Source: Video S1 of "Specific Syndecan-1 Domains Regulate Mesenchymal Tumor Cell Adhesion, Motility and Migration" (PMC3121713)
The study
The authors stably transfect two human mesenchymal tumor cell lines, B6FS fibrosarcoma and STAV-AB malignant mesothelioma, with EGFP-tagged full-length or truncated forms of syndecan-1, a cell-surface proteoglycan, and test adhesion, chemotaxis, random movement and wound closure.

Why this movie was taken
It is the control in a set of ten random movement videos, one per transfectant. By its place in the file order it shows B6FS cells carrying the EGFP vector alone, with no syndecan-1 construct; no label in the frames confirms this. Cells were seeded in a glass-bottom 12-well plate and kept at 37°C for 6 h before imaging under normal culture conditions. The view is a single grey-scale panel that looks like transmitted light; no fluorescence is displayed. 10× dry objective, one image every 15 min over 16 h, 65 frames. No clock or scale bar is visible. In the study, individual cells were tracked for total path length and final displacement.

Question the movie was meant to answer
How do individual control cells move over 16 h, as a reference for the syndecan-1 transfectants?

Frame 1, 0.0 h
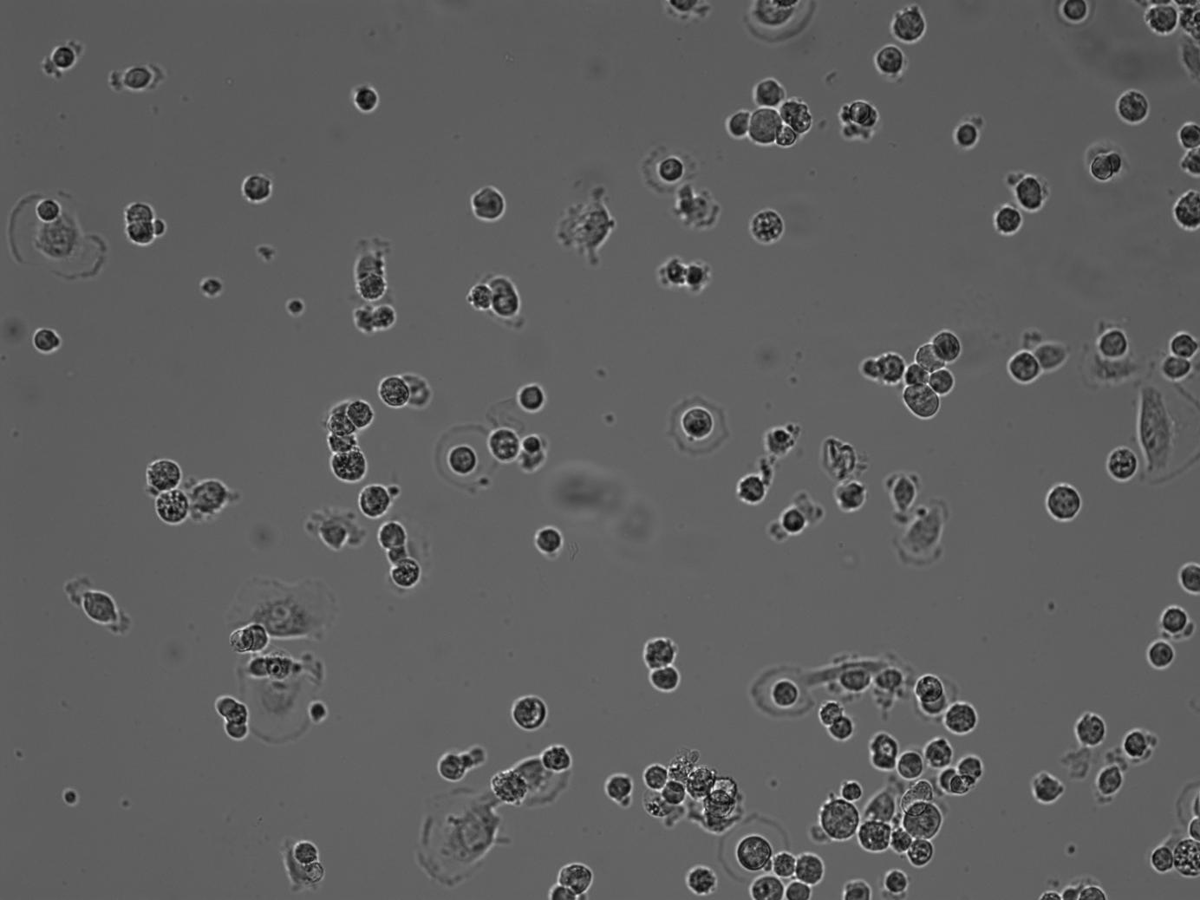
These are probably B6FS human fibrosarcoma cells carrying only the EGFP vector, so whatever they do reflects their endogenous adhesion machinery. A mesenchymal cell of this kind moves by pushing out an actin-driven lamellipodium, anchoring it to adsorbed matrix through integrins, and pulling its body forward with actomyosin while rear adhesions release. Syndecan-1, through its heparan sulfate chains and core protein, is known from other cells to act alongside integrins and bind growth factors, so adding it could change spreading, speed or persistence. This control sets the baseline: how far each cell travels and how far it ends up from its start, with no imposed gradient.

Six hours after seeding, the population is caught at very different stages of attachment. Most cells are still round and refractile, many in pairs or small clumps, which suggests weak adhesion or incomplete dispersal at plating. Several have a round body ringed by a thin, flat lamella, an isotropic spreading stage with no chosen front. Only a few are broadly flattened or elongated, with a visible nucleus. Some small, lumpy cells may be blebbing as they begin to spread, or may be damaged; one frame cannot separate these, nor show who is moving.

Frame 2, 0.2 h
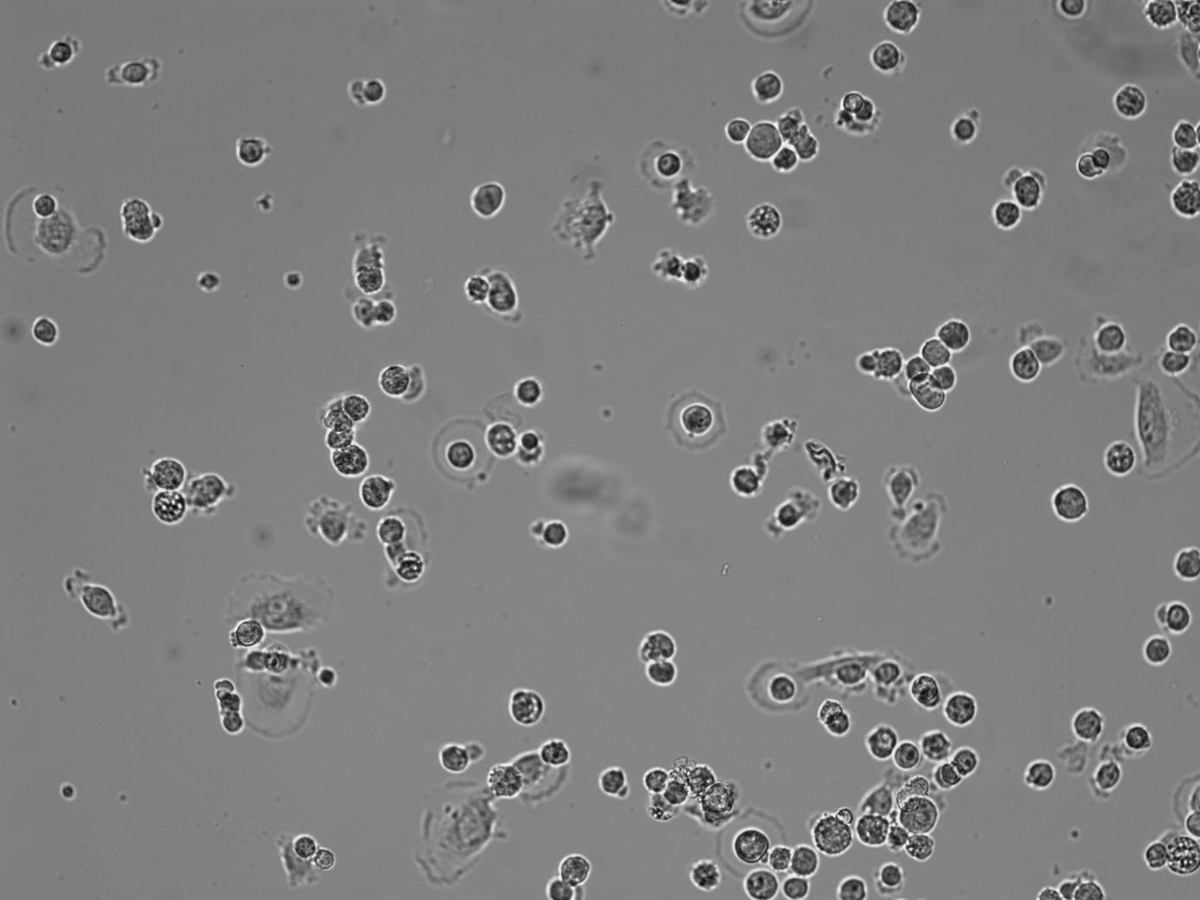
Over these 15 minutes the cell surfaces change much more than the cell positions. Several round cells have gained a small side lobe, including two isolated ones that were nearly smooth before. This fits blebbing, in which actomyosin pressure pushes membrane off a weakened cortex within a minute or so and the cortex then regrows, although a small neighbour coming into view could look similar.

Firmly attached cells hardly change. The symmetrically spread cells keep their ring of lamella at about the same width, and the broad flat cells keep their outlines, so none has yet committed to a front.

The larger displacements belong to weakly anchored cells. One round cell near the upper left shifts by more than its own diameter, and a nearby fragment shifts in the same direction, which points to passive drift rather than crawling. In the upper clump, round cells have pulled apart or rolled, so their mutual contacts are probably loose. Such passive shifts would inflate path length if tracked.

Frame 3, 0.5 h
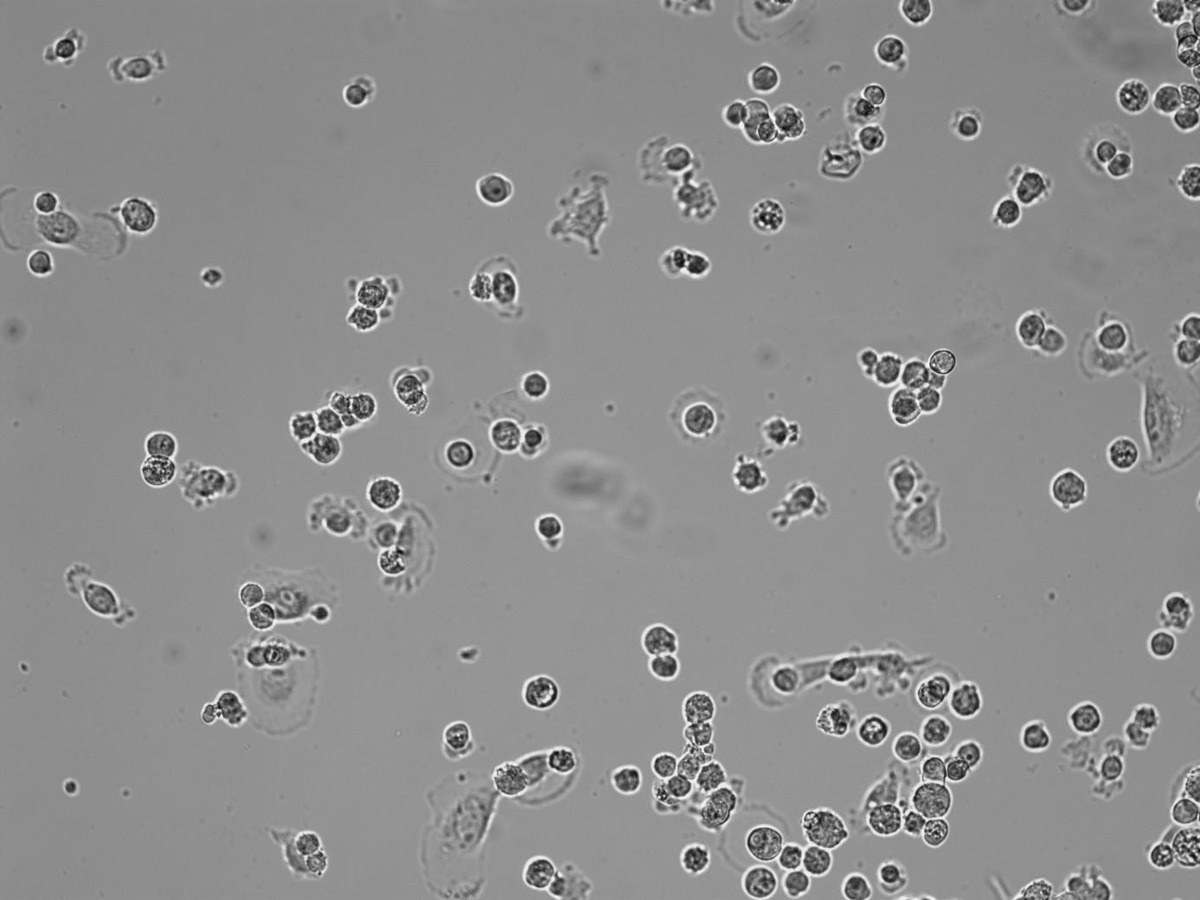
A few anchored cells are now advancing their edges, so actin-driven protrusion is adding area faster than it moves cell bodies. The broad cell at the upper left has pushed its two opposed lamellae farther apart while its nucleus stays almost in place. The two fronts are probably pulling against each other, and net travel should wait until one wins and the other retracts. A cell left of centre has widened its crescent-shaped, ruffled lamella on one side, an early sign of asymmetry. The isolated ring-shaped spreaders still show no dominant front.

Round cells remain poorly anchored: the central-right clump has repacked, and some isolated bodies are no longer where they were, so they probably drifted or rolled. Blebbed outlines keep changing, which fits active cortical contraction, although dying cells can also bleb. One shrivelled, angular body now beside the upper clump is probably a dead cell or remnant carried there.

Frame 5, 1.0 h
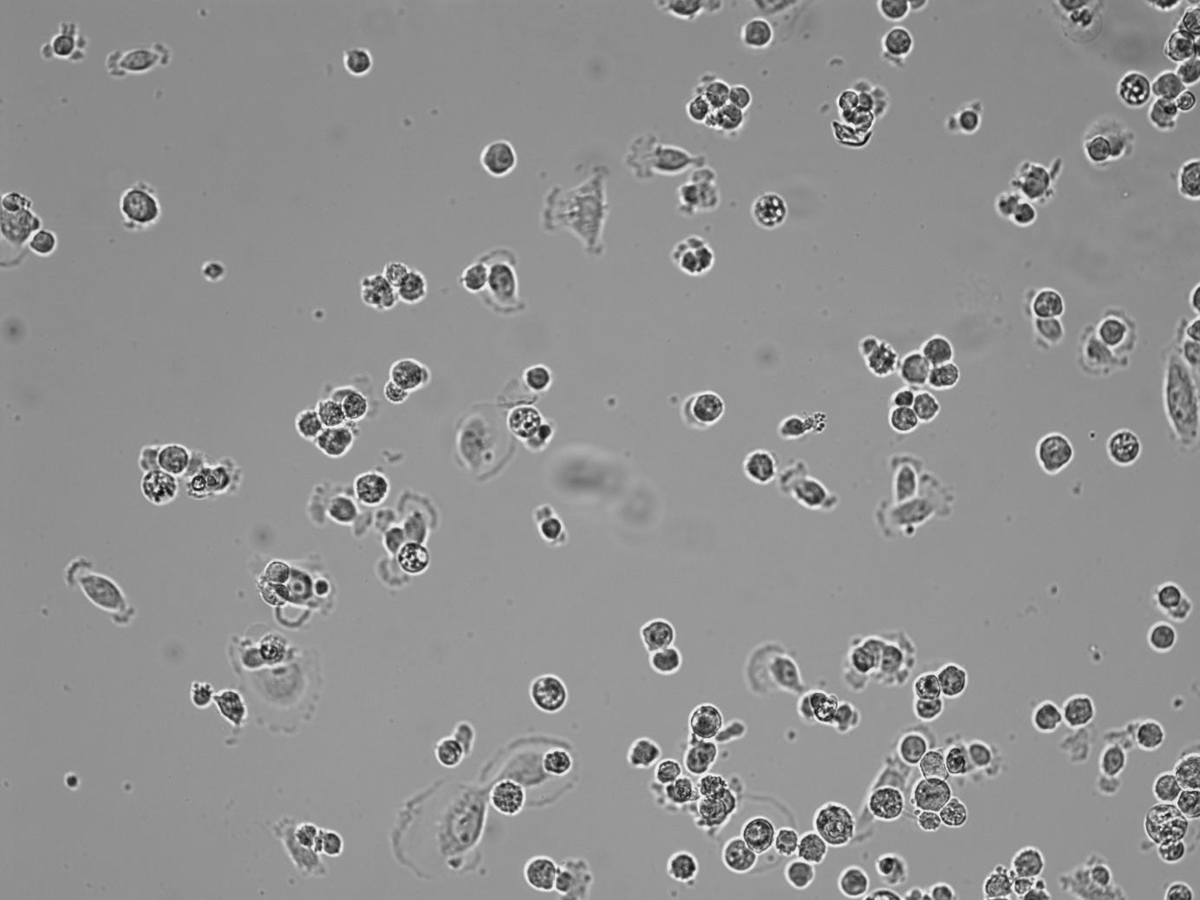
The opposed fronts of the broad upper-left cell have now resolved as expected. By 0.8 h its inward lamella had shrunk to a tapered tail, and by 1.0 h the body had moved outward to the edge of the field. Rear adhesions probably gave way, letting actomyosin pull the cell after the surviving front.

A similar release splits the long chain of cells in the lower half. It stayed joined at 0.8 h, then separated within 15 minutes into a single cell with a fan-shaped lamella facing away from the break and a compact, blebby pair. Tension from the outward-pulling front probably broke a weak contact.

The ring-shaped spreaders diverge. One left of centre flattened until its nucleus showed, whereas the isolated central one lost its ring, keeping only a thin crescent on one side. Early spreading is therefore reversible here, probably because young adhesions have not matured enough to resist contraction. Many round cells still only regroup.

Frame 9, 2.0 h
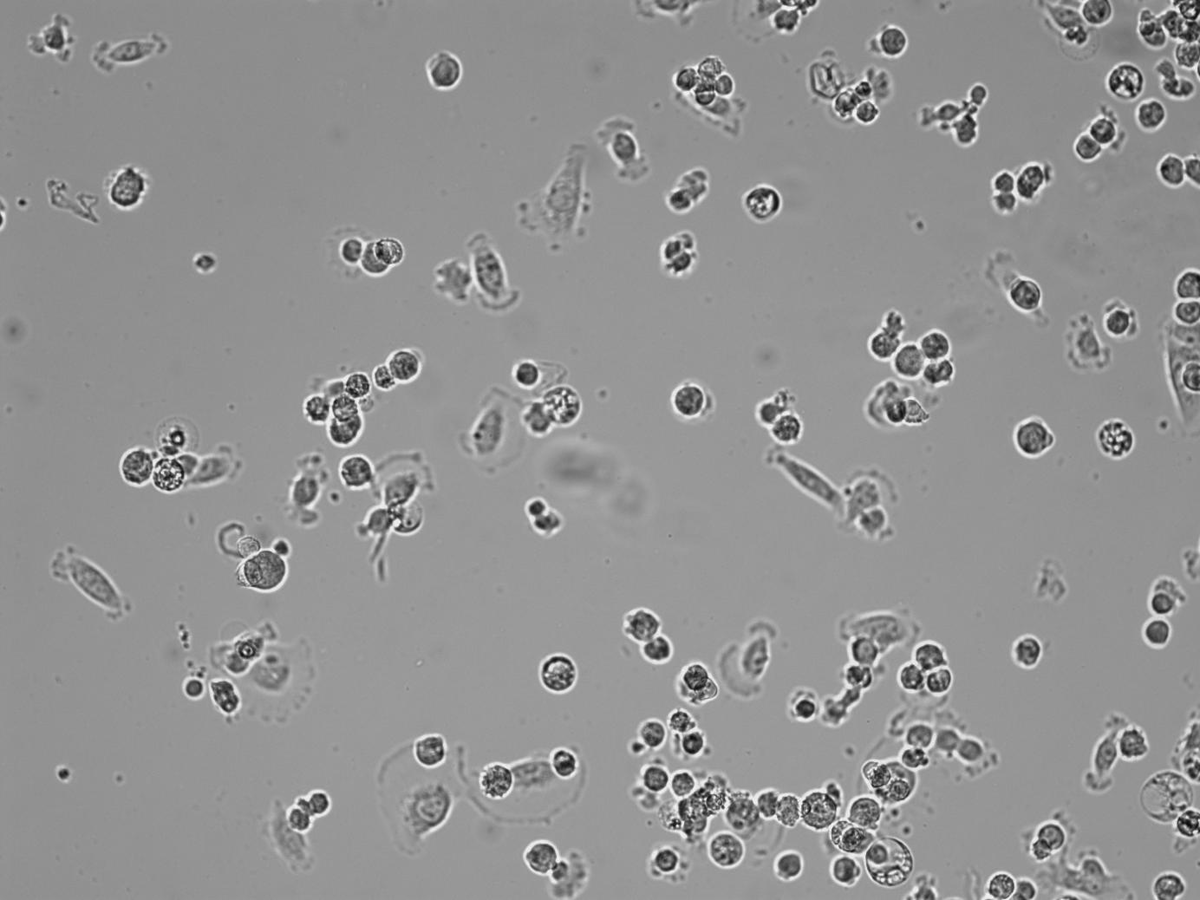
More cells are now firmly anchored and choosing an axis, though polarity often comes before much travel. Right of centre, a short lamellate cell draws out into a spindle over the hour, while its body moves little. Protrusion at both ends with tension between them would produce this.

The fan-shaped cell in the lower half shows that releasing a tail need not start sustained travel. After leaving the chain it still held a tail against a different cluster of round cells, visible until 1.2 h. By 1.5 h the tail had gone and the body had shifted about half a round-cell diameter toward its crescent lamella. It then stayed almost in place to 2.0 h, while a second small lamella appeared beside the first, so competing fronts probably stalled it. The two large flat cells at lower left also lost contact.

Spreading remains reversible. The flat pair beyond the spindle became compact at 1.5 h, then respread as two lobes, probably by retraction, although a rapid division cannot be excluded. Left of centre, a flat cell beneath attached bodies apparently rounded up by 1.5 h and stayed round, which could be detachment or mitotic entry; only two daughters would settle it.

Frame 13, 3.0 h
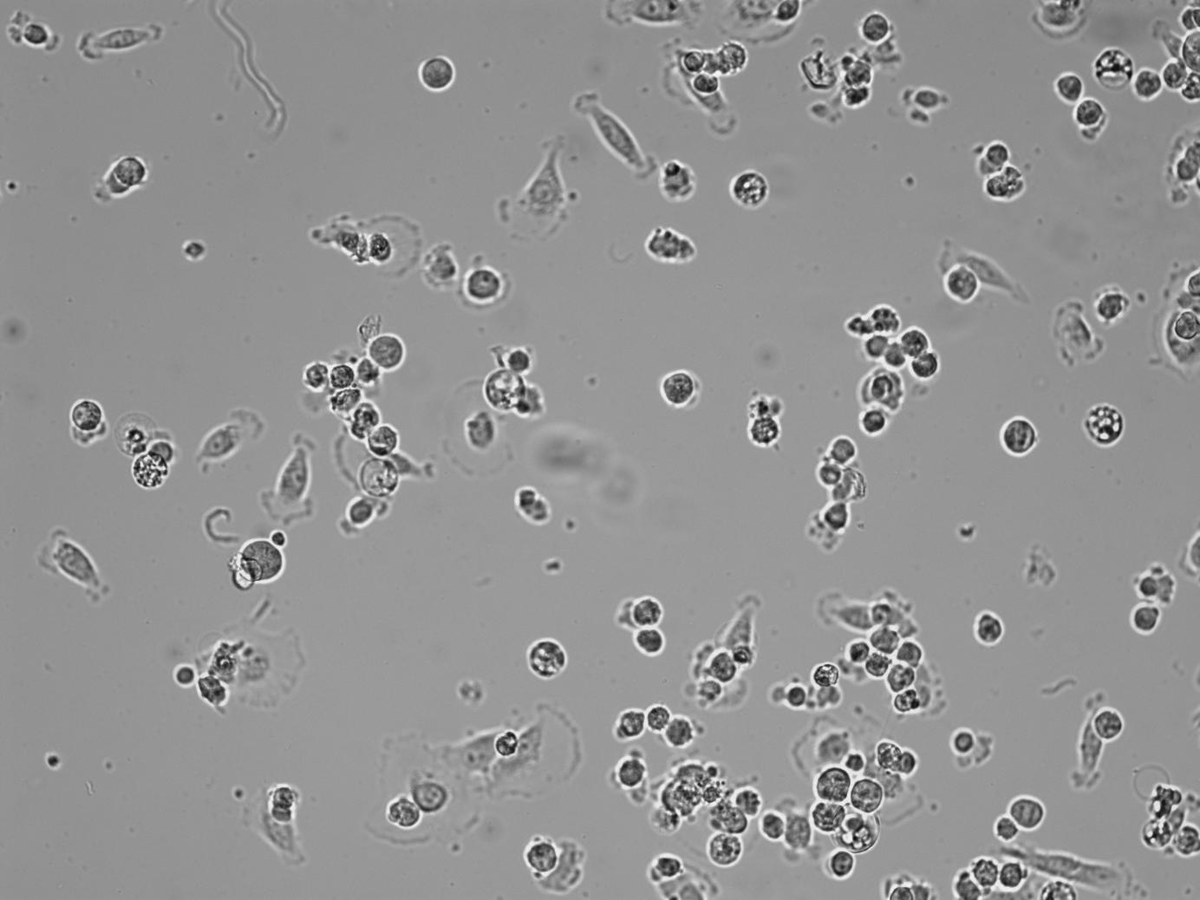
Polarity remains reversible in these cells, because contraction can quickly overwhelm anchorage. The spindle right of centre was still fully drawn out at 2.0 h, but by 2.2 h its free end had let go and the cell had recoiled into its neighbours. A shorter elongated cell then re-formed there and was compact and blebby again by 3.0 h, so I overstated how firmly the spindle was anchored. A flat cell left of the upper centre also rounded up between 2.8 and 3.0 h, by retraction or mitotic entry.

Other cells gain ground. At the upper centre, a short cell stretched into a spindle. On the left, one cell left its clump behind its lamella, advancing about half a body length, which looks like true crawling. The isolated blebby cell at upper left apparently flattened on one side, so its blebs need not have meant death. The two large flat cells regained contact.

A small shift shared by many objects, including debris, would add false path length.

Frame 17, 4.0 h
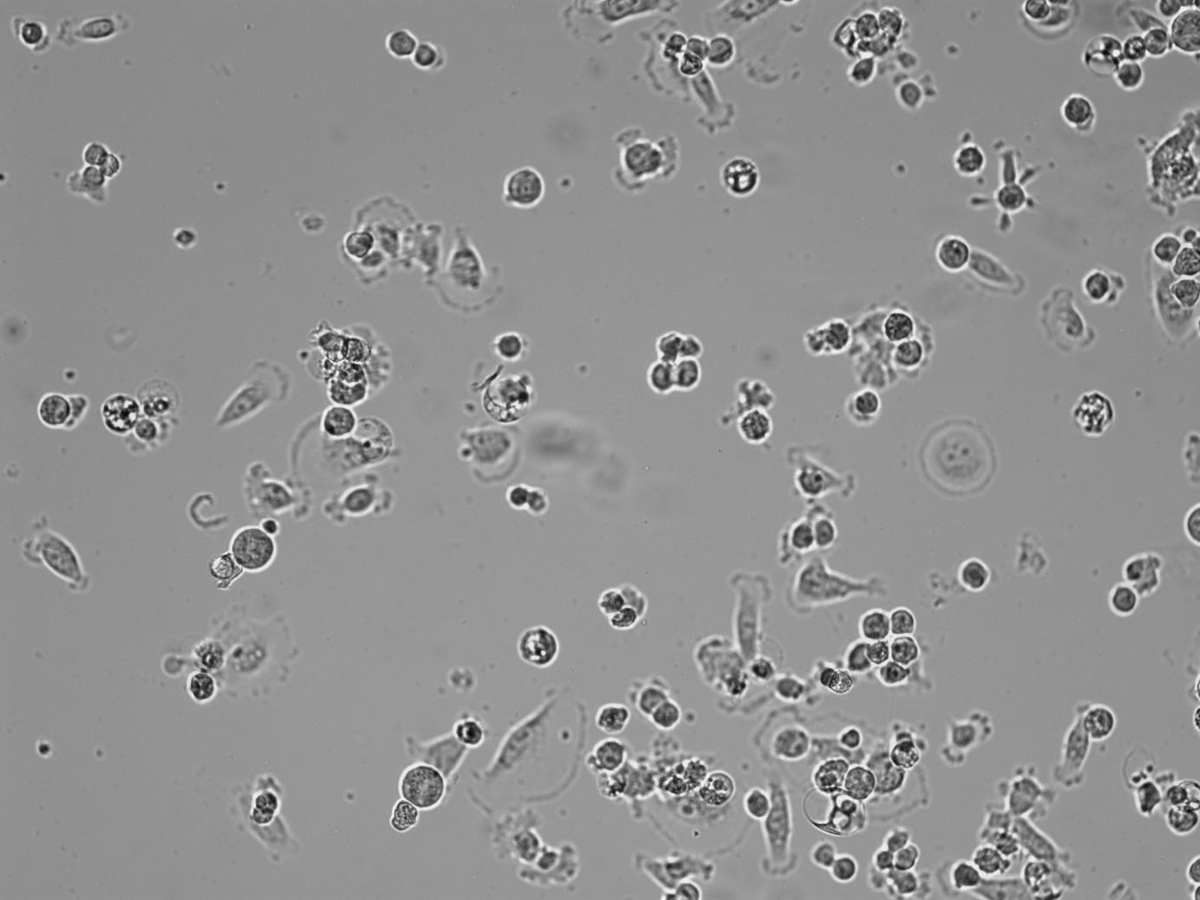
Cell division now joins adhesion in shaping what these cells do. The isolated round cell just above the centre carried a line across its middle at 3.8 h, probably a metaphase plate, and two smaller bodies lay side by side there at 4.0 h. A smooth round cell near the top was likewise replaced by a pair, although a drifting neighbour could mimic that. Round cells are therefore not all poorly attached, as I implied earlier; some are mitotic.

Two spread cells rounded in place: the leftmost of the lower-left flat group by 3.5 h, and the triangular upper-centre cell between 3.8 and 4.0 h. Mitotic entry is plausible, retraction possible.

Spreading is also fast. The round cell right of centre shifted, settled, then flattened into a symmetric disc by 3.8 h, as expected when actin pushes outward on all sides.

The upper-centre spindle disappeared after 3.5 h, probably recoiling into the ragged, compact cell nearby. Below the centre-right chain, another cell gained a broad front and tapered tail while separating from its clump.

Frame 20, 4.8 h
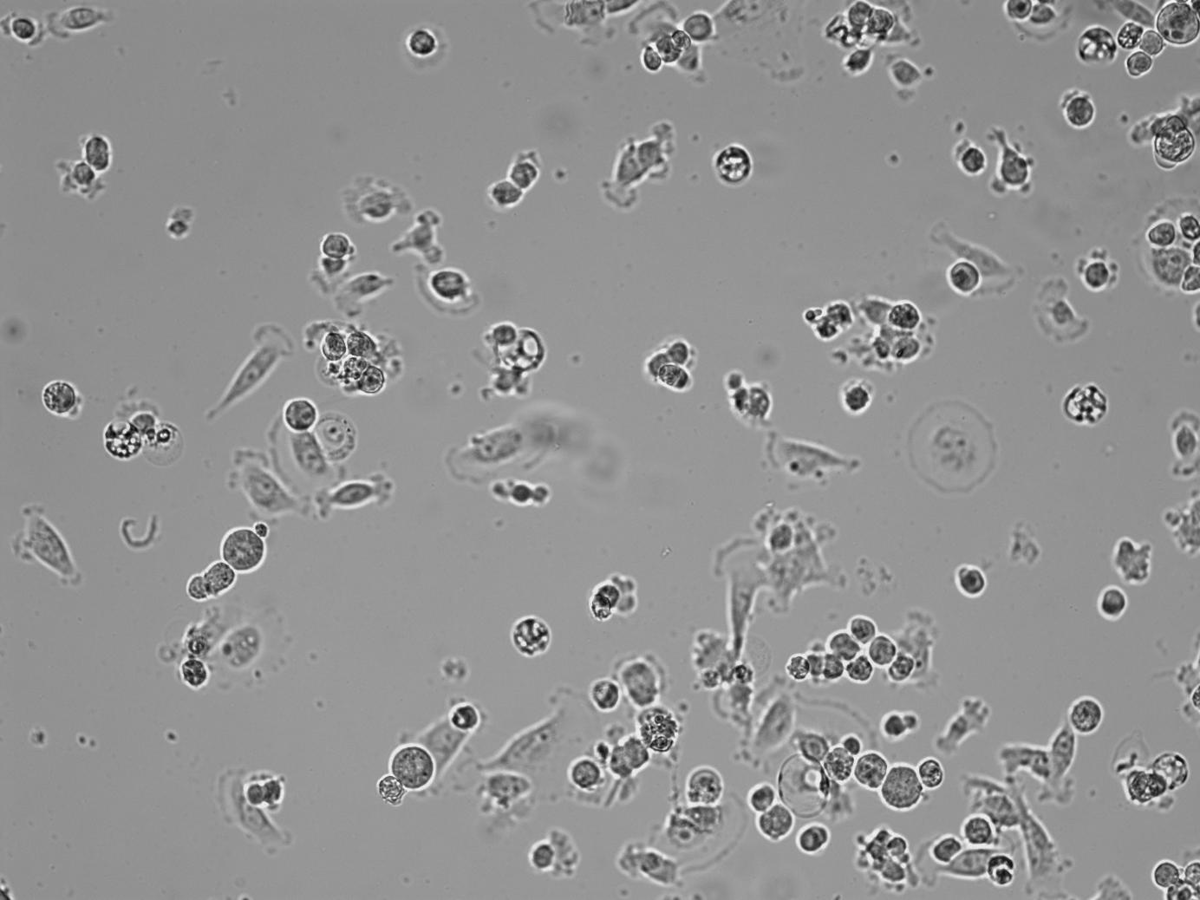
Polarization now outpaces translocation in several anchored cells, so protrusion stretches them more than it carries them. Below the centre, the long cell's front advances steadily to a neighbour's lamella while its rear stays among compact cells, drawing the tail thin by 4.8 h; rear release is probably limiting. Another cell left of centre first spreads nearly symmetrically at 4.2 h, then elongates, and the ruffled cell right of centre becomes a wedge with a tapered tail. The isolated disc only widens slightly, so spreading need not break symmetry.

The upper-left clump loosens between 4.2 and 4.5 h into separate spread cells, probably as lamellae pull weak contacts apart.

The triangular upper-centre cell that rounded by 4.0 h was in mitosis: it stays a smooth sphere at 4.2 h and is two equal bodies joined by a narrow bridge at 4.5 h, about half an hour after rounding. The topmost pair overlaps at 4.2 h and shows two bodies again at 4.5 h, each smaller than the sphere they replaced, so division still fits. The flat cell left of the upper centre that rounded at 3.0 h has instead respread behind a crescent lamella without dividing, so it had probably retracted.

